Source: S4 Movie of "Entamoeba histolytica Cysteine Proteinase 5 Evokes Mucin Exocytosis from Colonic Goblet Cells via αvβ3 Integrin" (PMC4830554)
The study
The authors use LS174T cells, a human colonic adenocarcinoma line with a goblet-cell phenotype that makes MUC2 mucin, and ask which host signals control mucin secretion when the parasite meets them.

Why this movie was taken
It is a positive control without parasites. Cells were transiently transfected with EGFP-tagged protein kinase C delta (PKCδ, green) and a mucin reporter, pmRuby2-MUC2CK (red, mucin in intracellular granules); not every cell need express them. Nuclei are stained with NucBlue (blue). About 24 h after transfection the cells were stimulated with 1 μM PMA, a phorbol ester that activates PKC. Live confocal imaging, single panel. The printed clock runs from 0 to about 18 min 47 s over 168 frames, roughly 7 s apart on average. Scale bar 10.60 µm. The exact moment of PMA addition relative to the first frame is not stated. The lower half of the last frame is black; the reason is not stated.

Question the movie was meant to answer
Do the distributions of PKCδ and of the mucin granules in the cell change after PMA, and if so how, where and when?

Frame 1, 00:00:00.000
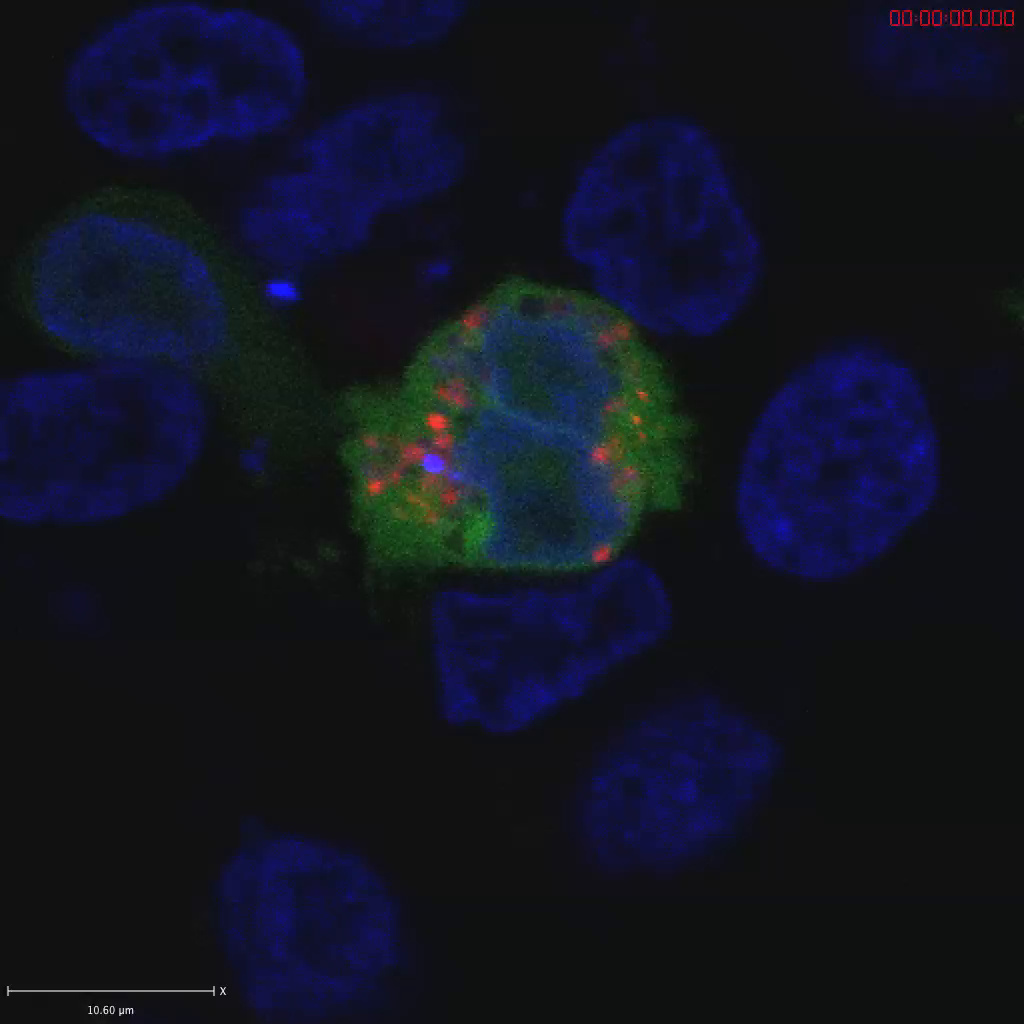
The goblet-like LS174T cell packs MUC2 mucin into granules and holds many in reserve until a signal triggers exocytosis. PKCδ is one candidate relay: in other cells it rests largely in the cytosol in a folded, inactive form, and diacylglycerol draws its C1 domains onto membranes, where it becomes active. PMA mimics diacylglycerol, so this parasite-free control asks whether activating PKC directly relocates PKCδ and mobilises mucin.

The one cell here that clearly carries both reporters looks unstimulated, or not yet visibly responding. Its PKCδ-EGFP fills the cytoplasm, is weaker over the nuclear area, and forms no continuous bright rim at the cell surface, which fits a mainly cytosolic kinase. A brighter patch beside the nucleus may be a local membrane-rich pool or simply thicker cytoplasm. The nuclear area is two adjoining bodies with a thin PKCδ-containing seam between them, so this could be a binucleate cell, a deeply lobed nucleus or two tightly apposed cells.

MUC2CK marks discrete granules, roughly 1 µm or less, clustered in the cytoplasm on both sides of the nuclei, with a few near the cell edge, so the cell still holds stored mucin. A neighbour expresses PKCδ faintly without evident mucin label; most others show only nuclei. Since the time of PMA addition is unknown, this may not be a true pre-stimulus baseline.

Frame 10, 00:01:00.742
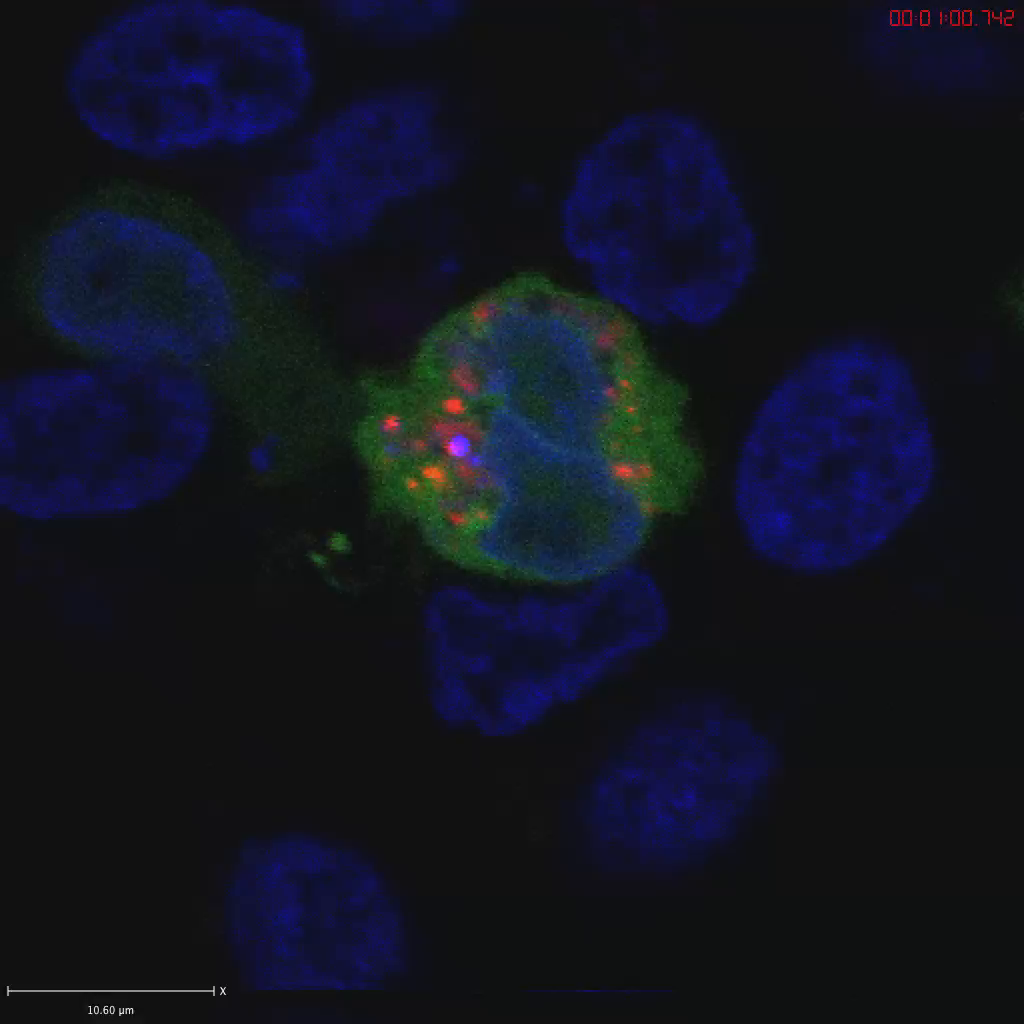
PKCδ has not yet visibly translocated: after a minute the kinase still fills the cytoplasm, with no continuous rim at the cell surface and no obvious loss from the cytosol. The bright PKCδ patch beside the lower nuclear body has faded, but that body changed outline in the same place, so the cell may simply be cut at a slightly different level.

The mucin store is mobile but largely retained. One MUC2 granule at the lower cell margin fades within about 20 s, while another beside the nucleus brightens and then resolves into two adjoining spots. Neither proves exocytosis, since no mucin appears outside the cell, and sub-micron granules easily leave a thin confocal plane.

The cell's lower flank has drawn in, leaving a rounder outline, and PKCδ-containing spots now stand out just beyond it. These are probably retraction remnants or bits of cell extension; early PMA-driven cytoskeletal change is possible, but focal drift could contribute.

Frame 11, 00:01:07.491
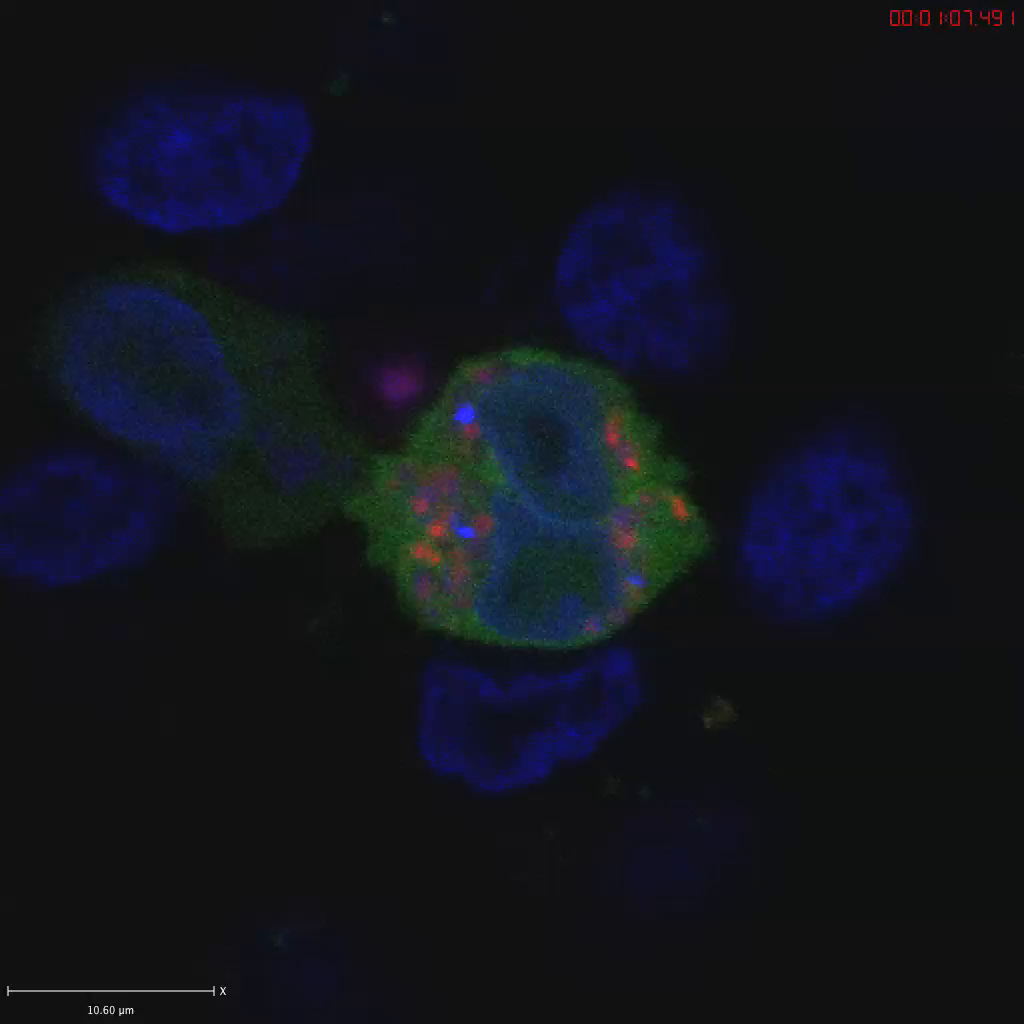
PKCδ still has not translocated: the kinase fills the cytoplasm and runs in the seam between the two nuclear bodies, with no continuous rim at the cell surface. The whole cell group shifts together by roughly 3-4 µm in under 7 s, while the two lowest nuclei nearly vanish and others shrink in section. That is a stage and focus jump, not migration or nuclear change; disturbance during PMA addition is one possible cause, but this is a guess.

The cell retains mucin granules on both sides of its nuclei, including one now close to its margin. Across this jump they cannot be matched one by one, so that granule need not have moved outward. A MUC2CK- and NucBlue-positive body about 2 µm wide now lies just outside the cell's PKCδ-labelled border. It could be released material, debris or part of another cell newly in focus, so it is not evidence of secretion. The earlier PKCδ-positive spots are nearly gone from this plane, which weakens the retraction reading.

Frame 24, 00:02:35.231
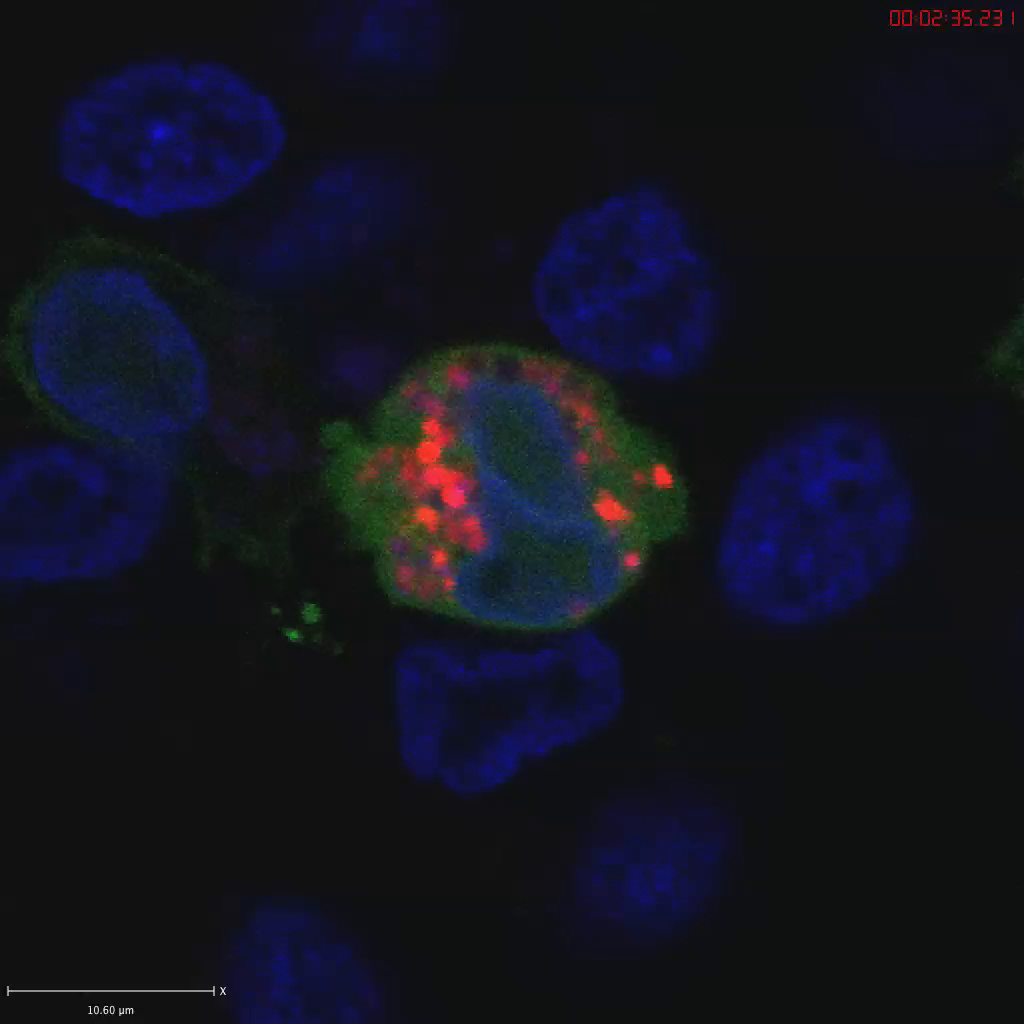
PKCδ translocates first in the fainter neighbouring cell. Its kinase gathers at the end far from the granule-rich cell by about 1:40, spreads into a nearly continuous surface rim by 2:35, and leaves the cytoplasm beside the nucleus at less than half its earlier level. The nucleus keeps its PKCδ and now stands out from the emptied cytosol. A focus change alone would not clear the cytoplasm and spare the nucleus, so PMA has probably already reached these cells and is holding C1 domains in the membrane.

The granule-rich cell lags. Its PKCδ stays mostly cytosolic with no gain at the surface. It makes roughly three times more kinase, so more PMA-occupied membrane sites may be needed before a rim stands out; that is a guess.

The mucin store looks suddenly fuller. Total MUC2CK signal more than doubles between about 1:15 and 1:41, falls back by a quarter within 7 s, then holds steady. Unlabelled nuclei shrink and return over the same period, so a moving focal plane probably explains much of this, although granule swelling or loss of acidity could contribute. No mucin is seen leaving, and the MUC2CK-positive body outside the cell merely fades.

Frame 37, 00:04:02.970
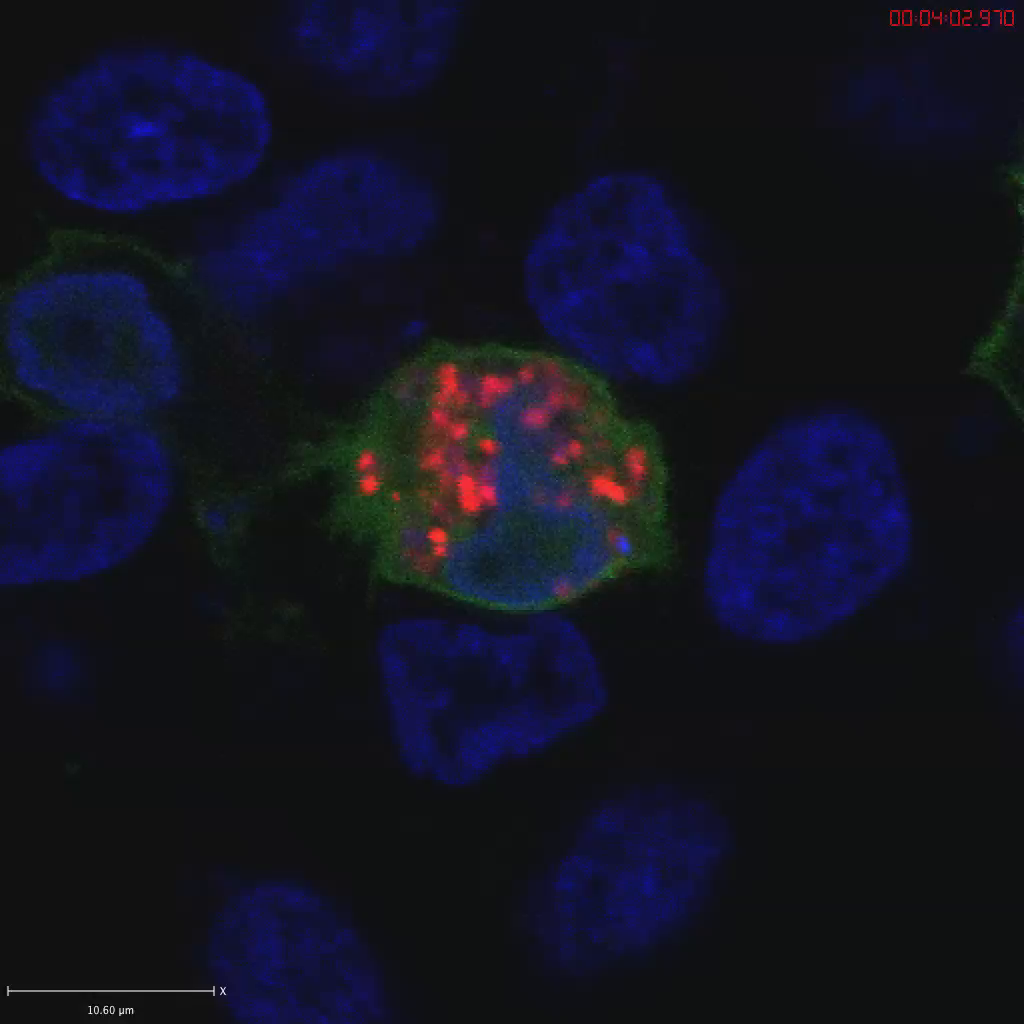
PKCδ begins to move onto the plasma membrane of the granule-rich cell, about two minutes after its neighbour. Its ratio of surface to cytosolic PKCδ is flat until about 3:16 and then climbs, as a thin, uneven edge appears along the upper and lower right margins while the cytosol starts to dim. The neighbour's cytoplasm is by now nearly empty of PKCδ, its rim persists and its nucleus still holds a large pool. That nuclear pool has evidently not yet reached the surface membrane. A third PKCδ-expressing cell at the far edge of the field also has a clear rim. Three cells responding in the same way fits PMA anchoring the C1 domains, and makes a focus artefact unlikely, though the upper nuclear body does shrink in section.

MUC2 stores are not depleted: the total granule signal changes by only a few per cent. Granules now occupy the space the upper nuclear body filled, probably because the plane passes through cytoplasm over or under it. Two granules appear one after the other near the side lobe's margin, and one on the opposite side elongates along the edge. Transport toward the cortex is possible, but no fusion or external mucin is seen. The lower flank spreads into an angular corner, perhaps from cortical remodelling.

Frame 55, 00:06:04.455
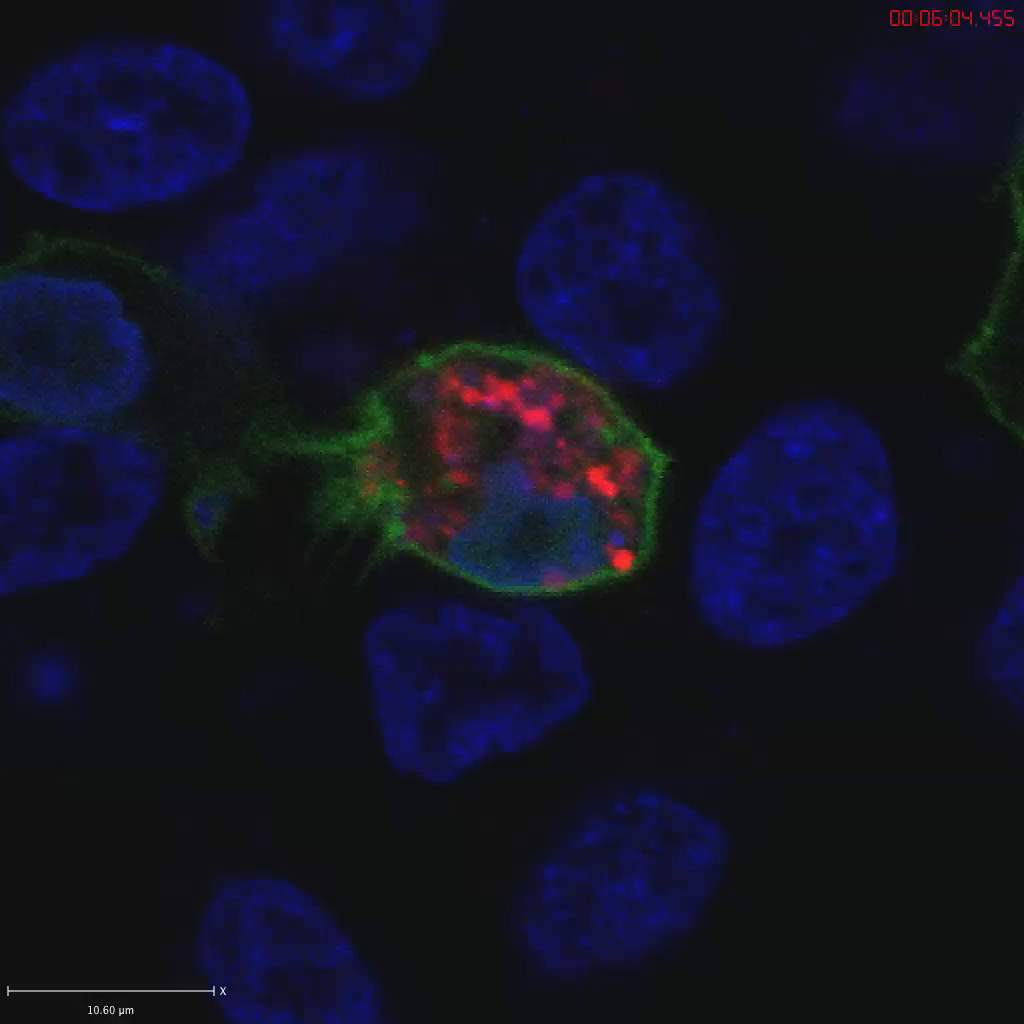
PKCδ has now translocated to the plasma membrane. The surface rim strengthens first along the cell's side away from the spiky flank, then becomes nearly continuous, while cytosolic PKCδ falls by about a third. Surface signal goes from just below the cytosolic level to about 1.8 times it in two minutes, as expected when PMA holds C1 domains in the membrane.

The cortex yields briefly as the rim forms. Near 4:10 to 4:15 the lower margin away from the spiky flank pushes out a rounded, PKCδ-lined bulge about 3 µm wide, which flattens back within about a minute. This looks like a small bleb, and a bright MUC2 granule comes into view at its base and stays there.

The mucin store starts to decline unevenly. Granules on the spiky-flank side, including the pair in the side lobe, lose more than half their signal, while the upper clusters lose little and the lower-margin group holds or gains. Uniform bleaching would not pick out one side, and unlabelled nuclei are nearly steady. Local release, granule decondensation or granules leaving the plane could each explain it; no mucin appears outside. The onset close to PKCδ recruitment is suggestive, not proof of a link.

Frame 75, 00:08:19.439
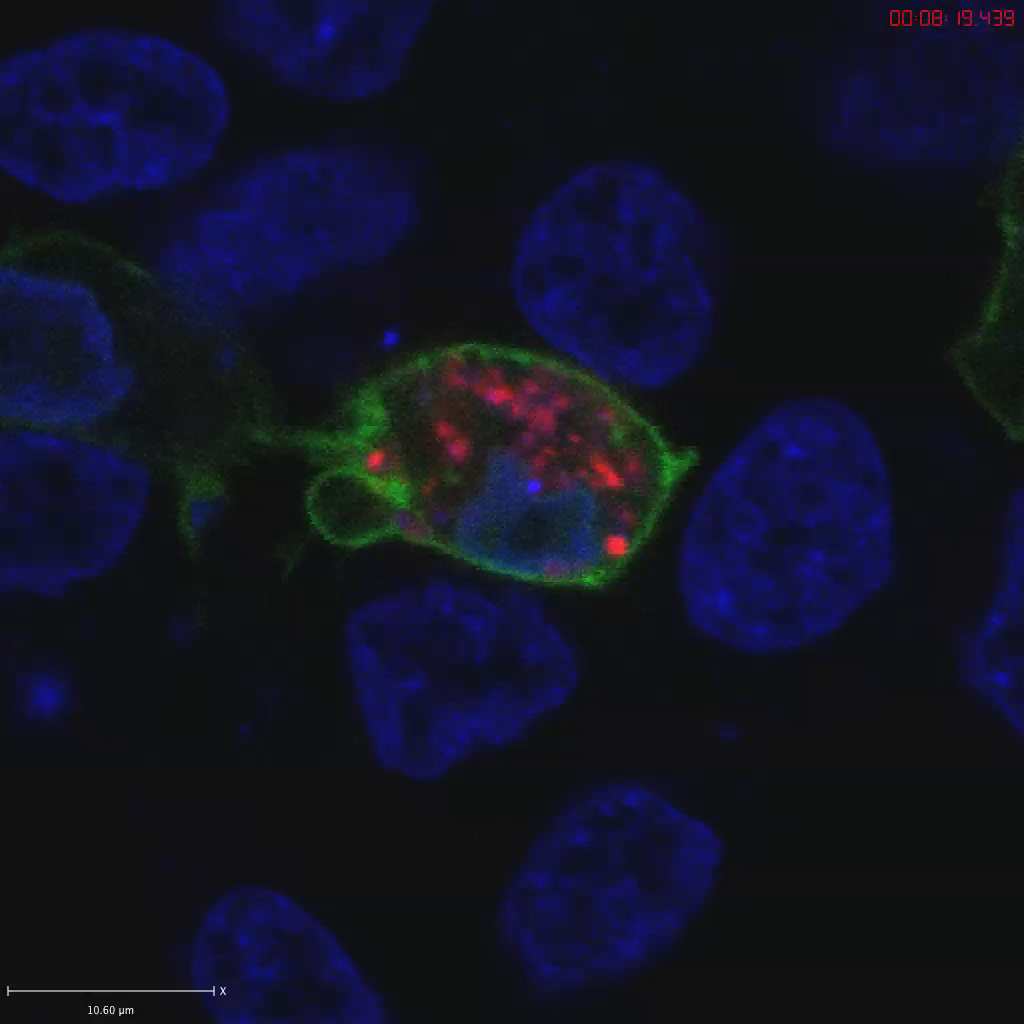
PKCδ now starts to gather at a second membrane, the nuclear envelope, while staying on the plasma membrane. In the neighbour a thin PKCδ edge outlines the nucleus from about 7 min as the nuclear interior dims; in the granule-rich cell a similar line appears along the nucleus between about 7 and 8 min. The two cells doing this with unlabelled nuclei steady makes a section effect unlikely. PMA may have penetrated to internal membranes and be capturing kinase from the nucleoplasm.

The cell surface also blebs at the spiky flank. A small PKCδ-lined ring and a neighbouring pocket come and go within about a minute, then a rounded bleb inflates to roughly 4 µm in under a minute. Its thin PKCδ outline and dim interior fit membrane carrying the kinase around depleted cytosol. In other cells, blebs form where membrane detaches from the actin cortex and internal pressure pushes it out; PMA-driven cortical weakening or contraction is plausible, but stress or phototoxicity could do the same. On the opposite side a PKCδ-rich point lengthens.

The bleb carries no visible mucin. The upper MUC2 cluster gradually dims and breaks into smaller spots, while the lower-margin granule persists and another brightens near the bleb's base. Partial release, bleaching or granule movement remain possible; no external mucin is seen.

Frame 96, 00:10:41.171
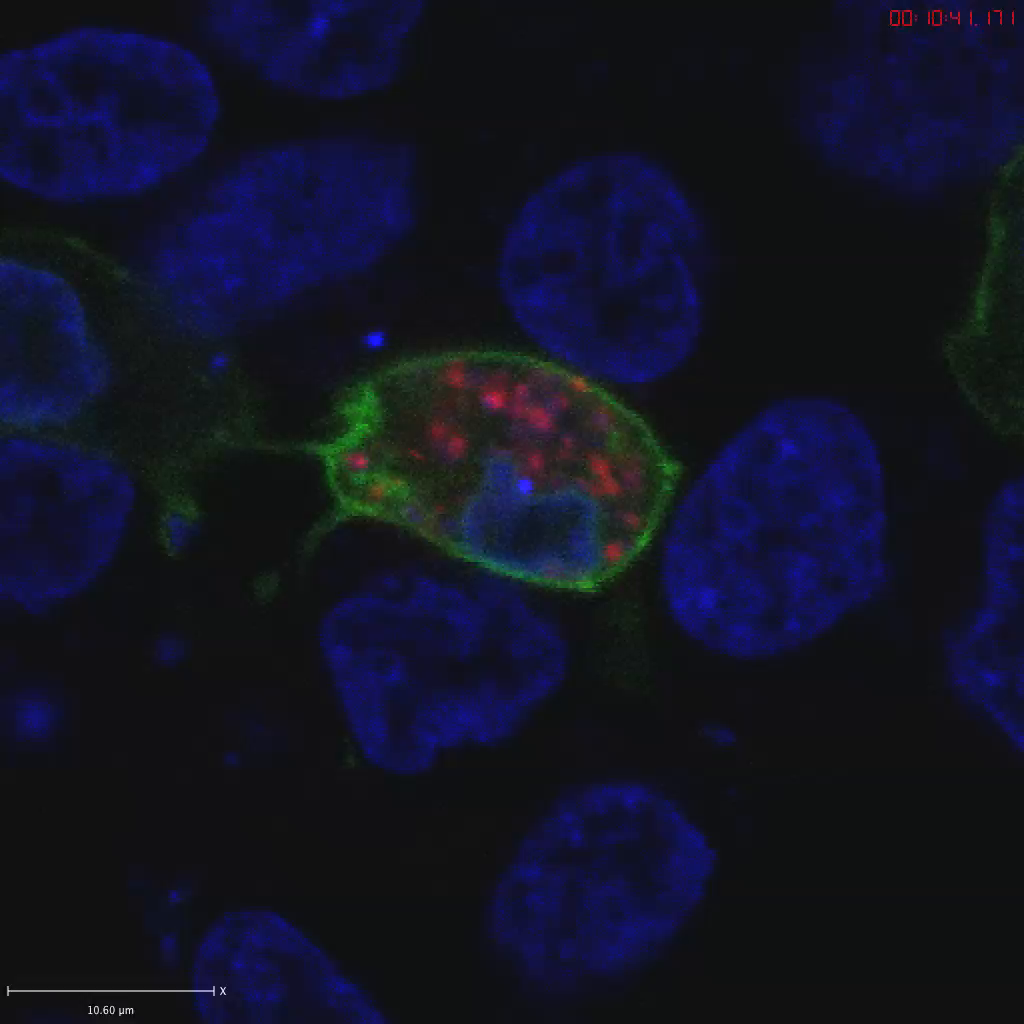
PKCδ builds up on the nuclear envelope and drains from inside the nucleus. By 10:41 the envelope of the granule-rich cell carries about twice the PKCδ of the nuclear interior, which has lost about a quarter of its signal over these two minutes, and the neighbour's nucleus shows the same outline. The surface rim stays equally bright, so internal membranes are recruited in addition to the plasma membrane. Kinase leaving the nucleoplasm is the likely source, though which face of the envelope it binds cannot be resolved.

The cell takes back its bleb, which merges into the side lobe and leaves a thick PKCδ-rich border. In other cells actin reassembles inside a bleb after expansion, and the cell retracts it over 1-2 min, probably through myosin (PMC4632591). Recovery at that pace would mean the cortex is still working, which argues against simple lysis. From the lobe's underside, thin PKCδ-positive processes emerge, one ending in a small bulb, and a faint PKCδ patch appears beyond the opposite lower margin. These may be retraction fibres and a thin lamella near the substrate.

The mucin store keeps weakening: MUC2 granules dim across the cell, the lower-margin one unevenly, while a small granule becomes visible against the upper PKCδ rim. Such broad dimming fits bleaching as well as partial release; no fusion or external mucin is visible.

